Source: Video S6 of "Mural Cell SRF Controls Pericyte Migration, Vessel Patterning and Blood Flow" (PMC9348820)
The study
The authors delete the Srf gene in mural cells (pericytes and vascular smooth muscle cells) of newborn mice, using tamoxifen-inducible Pdgfrb-CreERT2 and a floxed Srf allele, and examine the retinal vasculature with tissue staining, RNA sequencing, cell culture and imaging in living animals.

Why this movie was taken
It is part of the intravital imaging of retinal blood flow. Fluorescent beads (2 µm microspheres) were injected into the circulation as a stand-in for red blood cells; the bright signal is the beads, and a moving bead can appear as a streak whose length reflects its speed. The field is a region of capillaries between arteries and veins; individual vessels are not labelled. Left panel: control (Ctrl). Right panel: mural-cell Srf knockout (Srf-iMCKO). Greyscale, 201 frames, printed clock from 0 to 1600 ms (about 8 ms per frame). Scale bar 100 µm.

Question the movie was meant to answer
How do beads travel through the capillaries between arteries and veins in each genotype, and does this differ between the two?

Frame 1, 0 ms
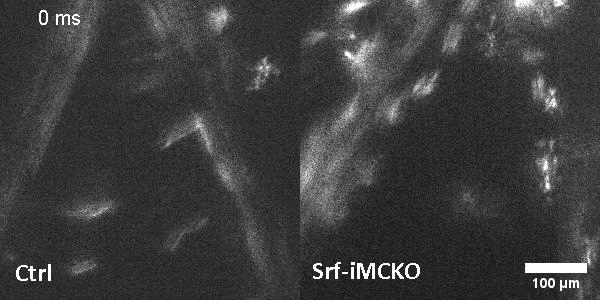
The system is the mouse retinal circulation: arteries feed a capillary mesh that drains into veins. Smooth muscle cells wrap the arteries and set their resistance, while pericytes line the capillaries. Together they normally step down pressure and spread blood across many narrow paths so that it can exchange oxygen with the neural tissue. From other work on this knockout, SRF drives contractile genes that retinal vessels need for tone (PMC10454173), so mural cells lacking it probably hold less tone. The 2 µm beads, smaller than red cells, test whether this changes transit from artery to vein.

In the control, two long, diffusely bright bands are probably larger vessels carrying many beads, and separate short streaks between them mark beads in what are probably capillaries. One bent signal suggests a bead path through a branch point. In the knockout, bead signal fills a broad, branching tract, and brighter patches line up along neighbouring paths, one nearly vertical. This could mean wide, low-resistance channels, but overlapping or out-of-focus vessels would look similar, and the two fields may not match anatomically.

Both circulations contain beads, but one frame cannot give flow direction, separate moving from stuck beads, or identify arteries and veins. Whether transit differs must come from the following frames.

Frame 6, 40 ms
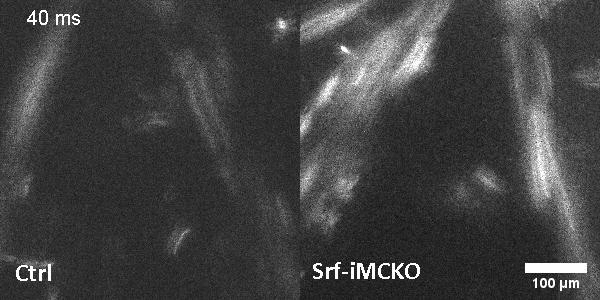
In the knockout, flow along the near-vertical vessel speeds up abruptly. Its beads form short, separate patches through 24 ms, then draw out into long streaks at 32 and 40 ms, while streaks in the broad tract also lengthen and brighten. Many beads changing together points to a pressure wave, probably cardiac systole; loss of mural tone could let pulses travel further downstream, but less than one beat is visible. Pulsatility alone does not make the vessel an artery.

The control's capillary bed passes beads briskly toward the right-hand large vessel: one bead low in the field advances about 70–85 µm per frame between 8 and 32 ms, roughly 9–10 mm/s. A loose cluster beyond that vessel covers only about 80 µm in 40 ms, roughly 2 mm/s, so some paths are slower.

In the knockout, a compact spot beside the tract never moves, suggesting an arrested bead. The dark area between its vessels holds a faint, fixed signal and gains one streak beside it only at 40 ms, so few beads enter there so far.

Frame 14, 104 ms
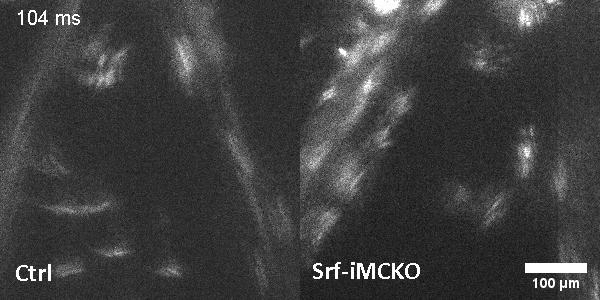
Flow in the knockout's near-vertical vessel now falls back from its surge. Its beads still draw long streaks through 72 ms, break into shorter lengths by 80 ms, and are compact patches at 96 and 104 ms. A fast phase of about 40 ms followed by slowing fits a cardiac pulse, though a second surge is needed to confirm it. The broad tract also shows shorter patches late on, but its crowding makes that less certain. If this pulse reaches vessels that arterial tone would normally shield, loss of SRF-dependent contractility is a likely reason.

In the control, beads repeatedly take cross paths between the two larger vessels, including a streak of roughly 170 µm at 72 ms and a curved one at 104 ms; several beads in line could lengthen these. A bead low in the field again runs toward the right-hand vessel from 48 to 64 ms, near 8–10 mm/s if correctly matched. Flow is thus shared among many routes with a common direction. The knockout's intervening area receives only occasional beads, as if wider channels divert flow, although focal depth could hide capillaries. Its arrested bead stays put.

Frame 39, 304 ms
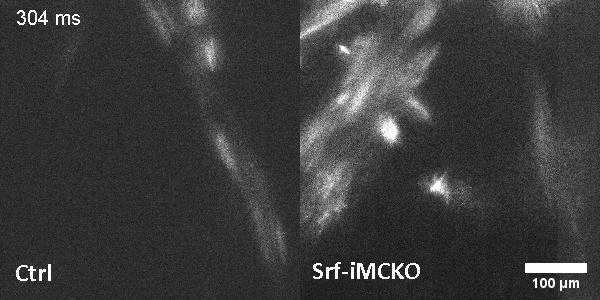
The knockout's near-vertical vessel pulses again, supplying the second surge needed. Its beads are short patches at 136 ms, long streaks by 168 ms, patches at 240 ms and a long streak again by 272 ms. Roughly 120 ms per cycle, near 500 beats per minute, fits a mouse heartbeat. Pulsatility is strongest in arteries, although normal mouse retinal capillaries pulse too and venules do so weakly (PMC6516827), so it does not by itself show failed damping.

In the control, bead patches in the right-hand vessel shift toward where the two large vessels converge, probably the optic disc, at about 24 mm/s. That makes it a vein. Crossing beads head toward it, one low in the field at about 6–8 mm/s from 192 to 208 ms, so the left-hand vessel is probably its artery. That vessel looks empty at 272 and 304 ms but carries beads at 296 ms, so bead supply is intermittent and weakens my earlier diversion argument. One compact control bead stays almost still from 264 to 280 ms, showing that not every route is fast.

The knockout's broad tract stays full, and compact beads or clusters now appear beside it, probably moving slowly in side branches. The arrested bead remains.

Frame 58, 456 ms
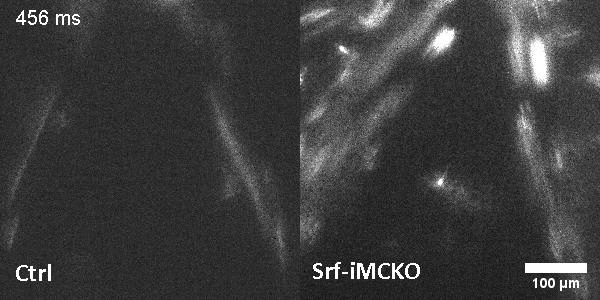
The heartbeat drives a third surge through the knockout's near-vertical vessel: its beads are a row of short patches at 384 ms and one long streak by 408 ms, about 130 ms after the last surge. The broad tract also carries long, smooth streaks at 408 ms, but in such a crowded vessel this alone cannot show that the pulse reaches it. Artery and vein remain unidentified here.

Between these vessels, the knockout's capillaries do carry some beads: a loose cluster at 352 ms and a roughly 150 µm streak at 408 ms, which fills a branch angled off the near-vertical vessel just as that vessel surges. A compact bead signal appears over the faint fixed patch at 304 and 456 ms but not between, suggesting passing beads, perhaps at a bend.

The control's left-hand vessel carries beads again from 312 ms, as an intermittent supply would, while patches in the right-hand vein keep running toward the convergence at about 25 mm/s. Control cross paths still carry beads; one loose cluster creeps toward the vein from 376 ms and barely shifts between 392 and 416 ms, consistent with slow transit in one capillary.

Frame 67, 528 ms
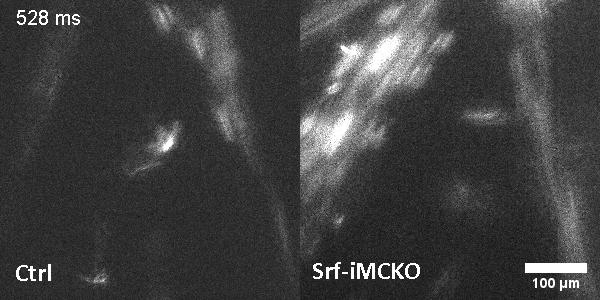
The knockout's near-vertical vessel is probably an artery. As its pulse wanes, its bead patches appear to move away from where the large vessels converge, probably the optic disc, at roughly 14 mm/s near 500 ms and 10 mm/s by 512 ms. A fourth surge draws them into long streaks by 528 ms, about 120 ms after the third. Arterial pulsatility is normal, so this vessel's pulse is weak evidence for lost damping.

The broad tract is the vein: its dense bead patches shift the opposite way, toward the disc, at roughly 10 mm/s. Capillary beads agree. The spot over the fixed patch moves toward the tract, about 4–6 mm/s from 456 to 480 ms, confirming a passing bead, and a looser cluster drifts the same general way, slowing to about 3 mm/s.

The control also sends beads through several cross paths at 480–528 ms. One low in the field heads toward the right-hand vein at about 7–8 mm/s from 512 ms, and that vein still runs discward near 24 mm/s. Knockout capillary beads and venous flow therefore look slower, not faster, in this pair so far. The arrested bead stays.

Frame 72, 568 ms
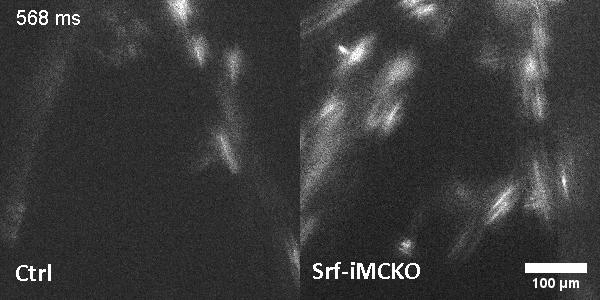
Beads cross between the large vessels in both retinas. In the control, a compact bead low in the field shifts about 60 µm per frame toward the right-hand vein between 528 and 544 ms, roughly 7–8 mm/s, continuing an even track that began at 512 ms and so is probably one bead.

In the knockout, a cluster low in the field appears to leave the probable artery's side at 536 ms and head toward the tract, reaching about 9 mm/s by 560–568 ms. Beads also reach a branch beside the artery at 560 ms and fill a long streak running away from it at 568 ms. These support artery-to-vein flow, through paths perhaps wider than single capillaries, and show that some knockout crossings are brisk.

The fourth surge wanes as arterial beads return to short patches by 560 ms. The tract smooths at 536–552 ms, then breaks into separate patches with gaps by 568 ms, so a weak pulse may reach it too. The arrested bead stays.

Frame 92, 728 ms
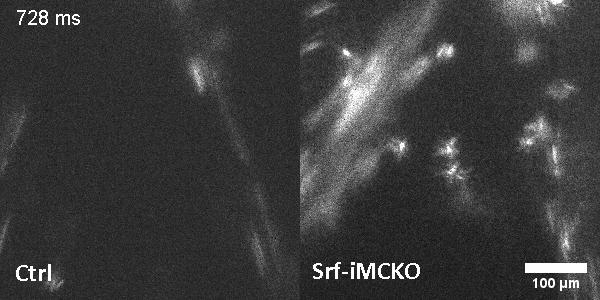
A knockout capillary bead stops and starts with the heartbeat. One compact cluster leaves the probable artery's side at about 4–5 mm/s, slows to roughly 1–2 mm/s from 600 to 640 ms while arterial beads are separate patches, then lies about 60 µm nearer the tract at 648 ms (7 mm/s if the same cluster), just after the artery surges, and is gone by 656 ms. Pressure pulses therefore probably reach this capillary. Healthy retinal capillaries also pulse (PMC6516827), so this need not mean lost tone. By 728 ms the arterial beads are short patches again and several compact signals lie along the cross paths.

The tract carries smooth streaks at 592–624 ms and 728 ms, when arterial beads are compact, so my suggestion that its smoothing shows the pulse reaching it is weakened; changing bead density could explain it.

The control sends a curved streak across at 592 ms. Its low paths then carry two beads toward the right-hand vein, each followed through four or five images between 648 and 688 ms at about 6–11 mm/s with no comparable pause. The arrested knockout bead remains while others pass beside it.

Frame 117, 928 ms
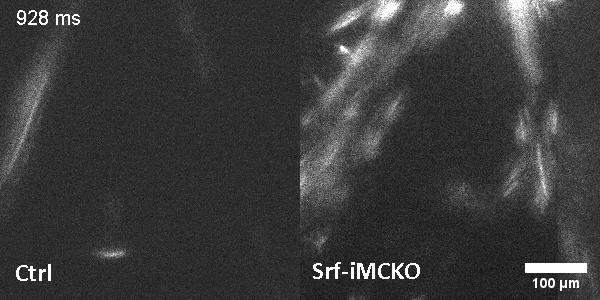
The heart drives two more pulses through the knockout's probable artery: bead patches become long streaks at 760–792 ms, are patches again at 832–864 ms, and streak again at 896 ms. The capillaries appear to follow. Several compact beads linger between the vessels from 728 to 760 ms, nearly all have left by 768 ms as the artery surges, and cross-path signals at 776 and 896 ms are drawn out.

One knockout bead or cluster can be followed across the whole bed from 792 to 880 ms, moving artery to tract over about 250 µm. It starts at about 6–8 mm/s, but averages only 2.5 mm/s from 832 to 864 ms, when arterial beads are patches. With the streaked branches leaving the artery at 928 ms, this confirms artery-to-vein transit. The arrested bead stays.

The control's cross paths fill again, with several streaks at 792 ms, a curved one about 160 µm long at 864 ms and a compact cluster at 896 ms. A low path carries a bead toward the right-hand vein at about 6–9 mm/s from 800 to 832 ms, and another along the same path at 920–936 ms. Its earlier sparsity was therefore intermittent bead arrival, and faster knockout transit has no support.

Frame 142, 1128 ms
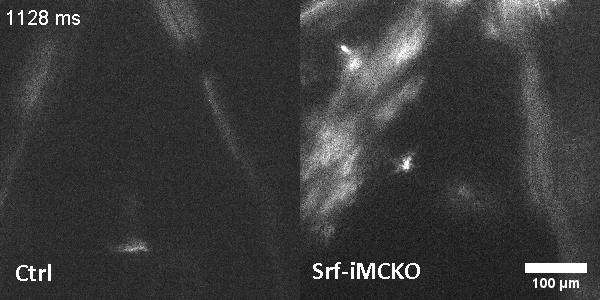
The heart drives two more surges through the knockout's probable artery. Its bead patches join into long streaks by 1024 ms, separate again by 1064–1096 ms, and lengthen by 1128 ms. Capillary beads stall between these surges. One arrives near the tract at about 3–5 mm/s by 1088 ms, then sits almost still (under 0.5 mm/s) until 1128 ms and has left its site by 1136 ms, just after the artery begins to surge. Others creep at about 1–3 mm/s from 968 to 1000 ms. A side branch off the artery fills with a long streak at 1024 ms. This strengthens my view that pulses reach the knockout's capillaries, although a narrow bend could also hold a bead. Passing clusters brighten the arrested bead at 960 and 1024 ms without dislodging it.

In the control, the right-hand vein runs steadily discward at about 22 mm/s, and its streak lengths follow no clear heartbeat rhythm. Several beads cross toward it together at 1056–1096 ms, the low one at about 5–6 mm/s and others near 10 mm/s if correctly matched. Control crossing is therefore faster in these paths, though sampled by few beads.

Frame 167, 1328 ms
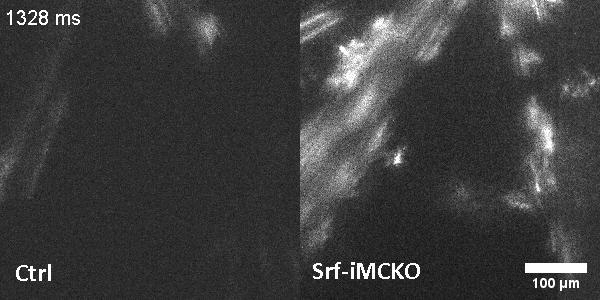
The heart continues its roughly 120 ms rhythm: the knockout's probable artery carries long streaks at 1128–1160 ms, separate patches by 1232 ms, streaks again at 1264–1296 ms and patches at 1328 ms. Beads recur in short cross paths at 1160, 1232 and 1328 ms, the last within about 25 µm of one that sat there at 1128 ms, so the same capillary routes probably feed the tract repeatedly. Signals beside the artery at 1192 and 1328 ms fit beads entering side branches. Bright clusters cover the arrested bead at 1296 and 1328 ms; in a vein flowing near 10 mm/s these are probably different clusters.

In the control, crossing beads run toward the right-hand vein. One low in the field is followed through five images ending at 1144 ms at about 6–9 mm/s, and another path carries a bead about 90 µm per frame, near 11 mm/s, from 1256 to 1272 ms. Bead patches in the right-hand vein still move discward at about 24 mm/s. Most followed knockout beads are slower than these, so the movie gives no sign of faster transit after SRF loss.

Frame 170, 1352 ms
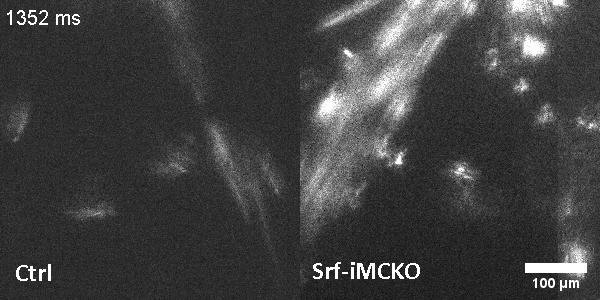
The knockout's capillaries carry beads from artery to vein, now along one path followed in consecutive images. A compact cluster leaves the probable artery's edge and covers about 100 µm toward the tract in 24 ms, roughly 4 mm/s. Arterial beads meanwhile stay compact, advancing at about 4–6 mm/s away from the optic disc side, as expected between heartbeats. So moderate transit does not need a systolic surge, and not every capillary stalls in diastole.

At the tract's capillary-side edge, a compact bead stays fixed. The repeated signal there may therefore reflect lingering or sticking, weakening my reused-route argument. The longer-arrested bead also stays, while the clusters around it rearrange within 8 ms, as passing beads in a vein would.

In the control, a cross-path signal lies slightly nearer the left-hand vessel at 1352 than at 1344 ms while a second appears nearer the right-hand vein. Since beads followed over longer runs cross toward that vein, this is probably one bead leaving and another arriving rather than reversed flow. Patches in the right-hand vessel cannot be matched reliably over these few images, so its filling pattern does not change its identification as a vein.

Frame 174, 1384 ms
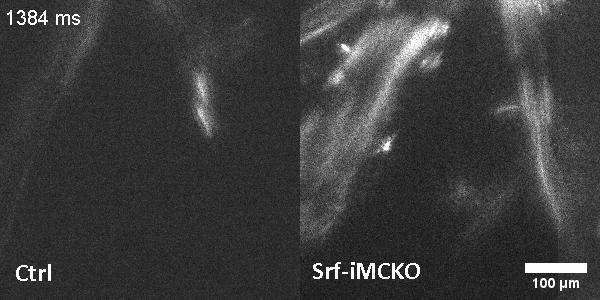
The knockout's heart drives another surge, and one capillary bead cluster may respond slightly. The probable artery's beads stay compact through 1360 ms, then draw into long streaks by 1368 ms. Once tissue drift is removed, the cluster slows from about 3.5 to 2.3 mm/s before the surge and returns to about 3 mm/s with it. That change is small, and the cluster also turns toward the optic disc side, so a bend could explain it; it is lost by 1384 ms.

A bright cluster in the tract shifts discward at about 10 mm/s between 1352 and 1360 ms, if matched correctly, which fits a vein. The compact bead I called fixed holds until 1376 ms, then appears about 20 µm nearer the tract as the artery surges, so it was probably lingering until the pulse moved it on, although a replacement is possible. The longer-arrested bead stays.

In the control, a bead low in the field moves about 95 µm toward the right-hand vein between 1360 and 1368 ms, near 12 mm/s if it is one bead. The cross paths then show no clear beads by 1376 ms, probably because arrivals are intermittent.

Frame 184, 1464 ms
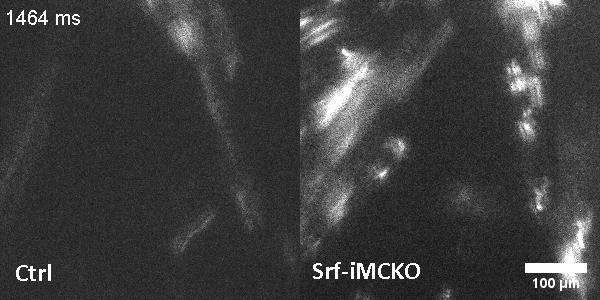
The knockout's probable artery passes from systole to diastole: bead streaks persist to 1408 ms, and compact patches dominate by 1440–1464 ms. One bright cluster, if matched correctly, moves away from the optic disc side at 8–9 mm/s between 1440 and 1464 ms, so arterial flow slows between beats but does not stop. Branches draw on this flow, with a short side streak at 1384 and 1408 ms and beads leaving toward the tract at 1424 ms.

Where the compact bead lingered at the tract's edge, the signal stretches by 1400 ms and is gone by 1440 ms; two compact signals then occupy nearly the same site at 1464 ms. This clearing in systole and refilling in diastole restores my reused-route argument over permanent sticking. The other, arrested bead remains.

The control's right-hand vein continues to drain beads discward at about 24 mm/s, and after a sparse stretch a cross path beside it carries a streak of about 80 µm at 1464 ms. Control capillaries therefore remain perfused, though few beads sample them here.

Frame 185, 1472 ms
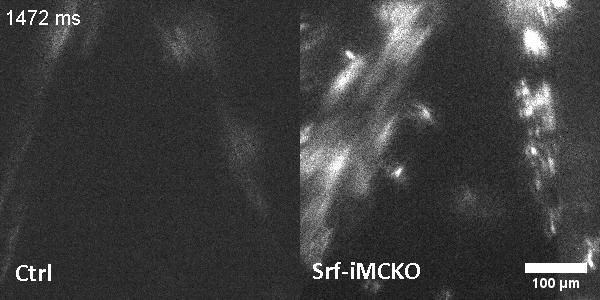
The knockout's capillaries appear to empty their beads along the vein's margin as well as straight into it. With tissue drift removed, the upper compact signal beside the tract lies about 70 µm further toward the optic disc, 8–9 mm/s if it is the same cluster. The lower signal sits roughly 20 µm further from the tract, so it is either following a bend or has been replaced. My reused-route reading therefore needs care, because these signals may belong to different small vessels.

The probable artery is in late diastole. Its beads stay compact, and the best match advances at only 4–5 mm/s, down from 8–9 mm/s, about as expected just before the next beat. The tract nevertheless carries smooth streaks, again uncoupled from arterial systole. The arrested bead stays.

In the control, the cross-path streak beside the right-hand vein disappears within 8 ms. It may have drained into that vein, which would fit artery-to-vein flow, but a bead that leaves its path in one frame gives no speed.

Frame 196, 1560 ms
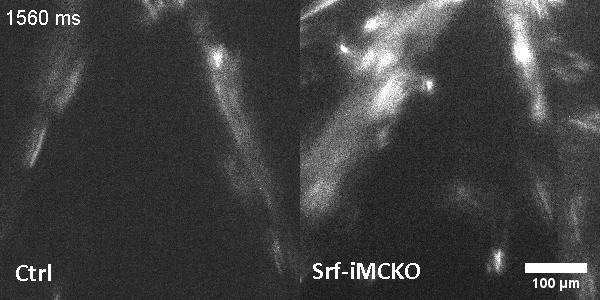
The heart drives another surge through the knockout's probable artery, about 130 ms after the last: compact beads at 1488 ms become long streaks by 1504–1520 ms, and separated signals return by 1560 ms. At the surge, a side branch fills in a forked shape, so the artery pushes beads straight into the exchange bed. A cluster beyond this fork at 1528 ms may move about 60 µm further toward the tract by 1536 ms, roughly 7 mm/s. Near the vein, compact clusters reappear at 1544 ms close to a site used at 1472 ms, supporting a reused route. The vein stays smooth as arterial streaks break up, so their pulses remain loosely linked. The arrested bead holds.

The control's cross paths refill too. A streak at 1536 ms is followed at 1544 ms by a compact signal about 40 µm nearer the right-hand vein, near 5 mm/s if it is one bead, while other signals come and go beside the vein. This fits the same artery-to-vein direction seen before. Just after systole the fastest knockout beads reach control speeds, so the two ranges overlap even though slow beads are commoner in the knockout.

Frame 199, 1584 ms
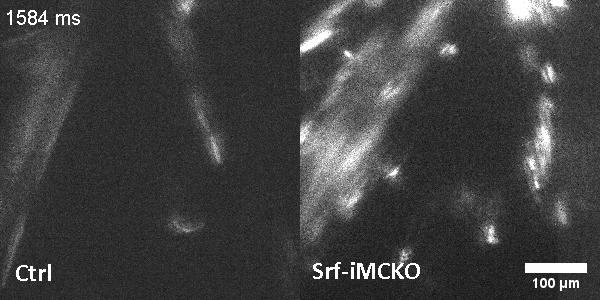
The vein in the knockout is now better identified. One bead cluster along the tract's capillary-side margin can be followed through the whole interval, moving toward the optic disc in even steps that total about 175 µm in 24 ms, roughly 7 mm/s after removing tissue drift. This supports my venous reading of discward flow along the margin at 1472 ms.

The knockout's artery is in diastole, its beads separated into compact patches from 1568 ms. Upstream, a cluster in the exchange bed slows from about 4 to 2.6 mm/s and is nearly still by 1584 ms; a second, partly hidden by the label, appears to stall too. Two capillaries slowing together in diastole repeats the stalls seen in earlier beats and favours pulse transmission into this bed, though branch points could also hold them.

In the control, a compact bead at 1568 ms moves about 65 µm toward the right-hand vein by 1576 ms, roughly 8 mm/s, and is probably the curved signal nearer the vein at 1584 ms. Control crossing thus continues artery to vein without a comparable stall.

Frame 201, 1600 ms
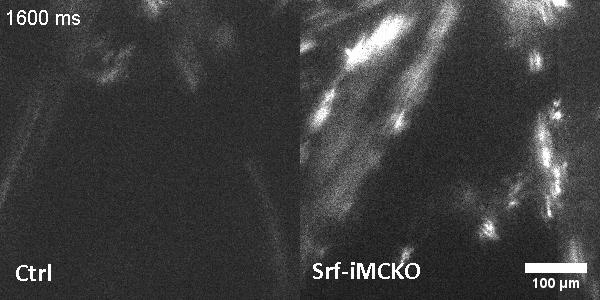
The knockout's artery stays in diastole, its beads mostly in separate patches, yet it still feeds the exchange bed: a loose cluster beside it moves about 35 µm into the bed by 1600 ms, roughly 4 mm/s if correctly matched. The two stalled clusters shift only with the tissue. Flow therefore differs between neighbouring paths even in the same phase of the beat, so local resistance as well as the pulse sets who stalls; the recording ends before another systole could show whether they restart.

At the tract's margin, the cluster tracked earlier probably continues discward at about 7 mm/s to 1592 ms. A compact bead lower down disappears as a streak forms beside it, perhaps drawn into faster venous flow. A bright cluster again covers the arrested bead.

In the control, the curved signal has left by 1592 ms, probably into the right-hand vein it was approaching, and cross paths end without clear beads while the large vessels still carry faint streaks. Beads cross both beds intermittently, but those followed in the knockout are mostly slower, so this pair of fields speaks against faster capillary transit after SRF loss without proving a general slowing.

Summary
Arteries feed beads into the retinal capillary bed, and veins collect them; mural-cell tone normally sets resistance along the way. In the knockout, the near-vertical vessel is probably an artery: its beads move away from the vessels' convergence, the probable optic disc, and alternate between long streaks and short patches about every 120 ms (near 500 beats per minute), with 13 surges from 40 to 1520 ms. Late in each beat they fall to about 5 mm/s without stopping. Side branches carry beads to the broad tract, a vein whose patches run discward at about 9–10 mm/s with little change over the beat. In the control, the right-hand vessel is the vein, running discward at about 24 mm/s, and the left-hand vessel is probably the artery. Beads cross from left to right through several roughly parallel paths, separated by nearly empty intervals, for example at 8–32, 512–544, 648–688, 800–832 and 1112–1144 ms.

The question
The movie answers this partly. Beads cross discretely from artery to vein in both genotypes. Control beads followed through three images mostly move at 4–12 mm/s, although a few linger (264–280 and 392–416 ms). Knockout beads mostly move below 4 mm/s and often pause, with brief runs of 6–9 mm/s. So this pair shows slower, stop-and-go capillary transit in the knockout, beside a broader and slower vein, and not faster passage. The video legend reports fewer crossings in the knockout; this is hard to confirm here, because lingering beads keep the bed looking occupied. Reduced capillary perfusion would fit the shunting and lost microvessels described in severe cases (PMC10454173). One field per genotype, with unequal bead supply and focal depth, cannot establish the size of the effect.

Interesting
1. Knockout capillary beads pause with the heartbeat. Nearly motionless beads occur almost only in the late part of the arterial cycle (around 616–632, 736–752, 1088–1120 and 1576–1600 ms) and usually move on at the next surge. The timing is fairly clear; its cause is not, since healthy retinal capillaries also pulse (PMC6516827) and the control's beat is unresolved. One cluster beside the artery still moves at 1600 ms, so neighbouring paths differ. Line scans of artery, capillary and vein synchronised to an ECG in both genotypes would test whether lost tone deepens the pulse.

2. The knockout vein appears about one and a half times as wide as the control's but carries beads at less than half the speed. Venous dilation could explain this, though blur broadens both and the vessels may not be matched. Diameter and velocity from the same veins, with a plasma dye, would show whether total flow changes.

3. One knockout bead stays fixed beside the vein from 0 ms while clusters pass. I am confident that it is arrested, but not why. It could have stuck to endothelium or a leukocyte, or lodged in a side branch. Counting arrested beads across animals, with endothelial and leukocyte labels, would test whether SRF loss matters.

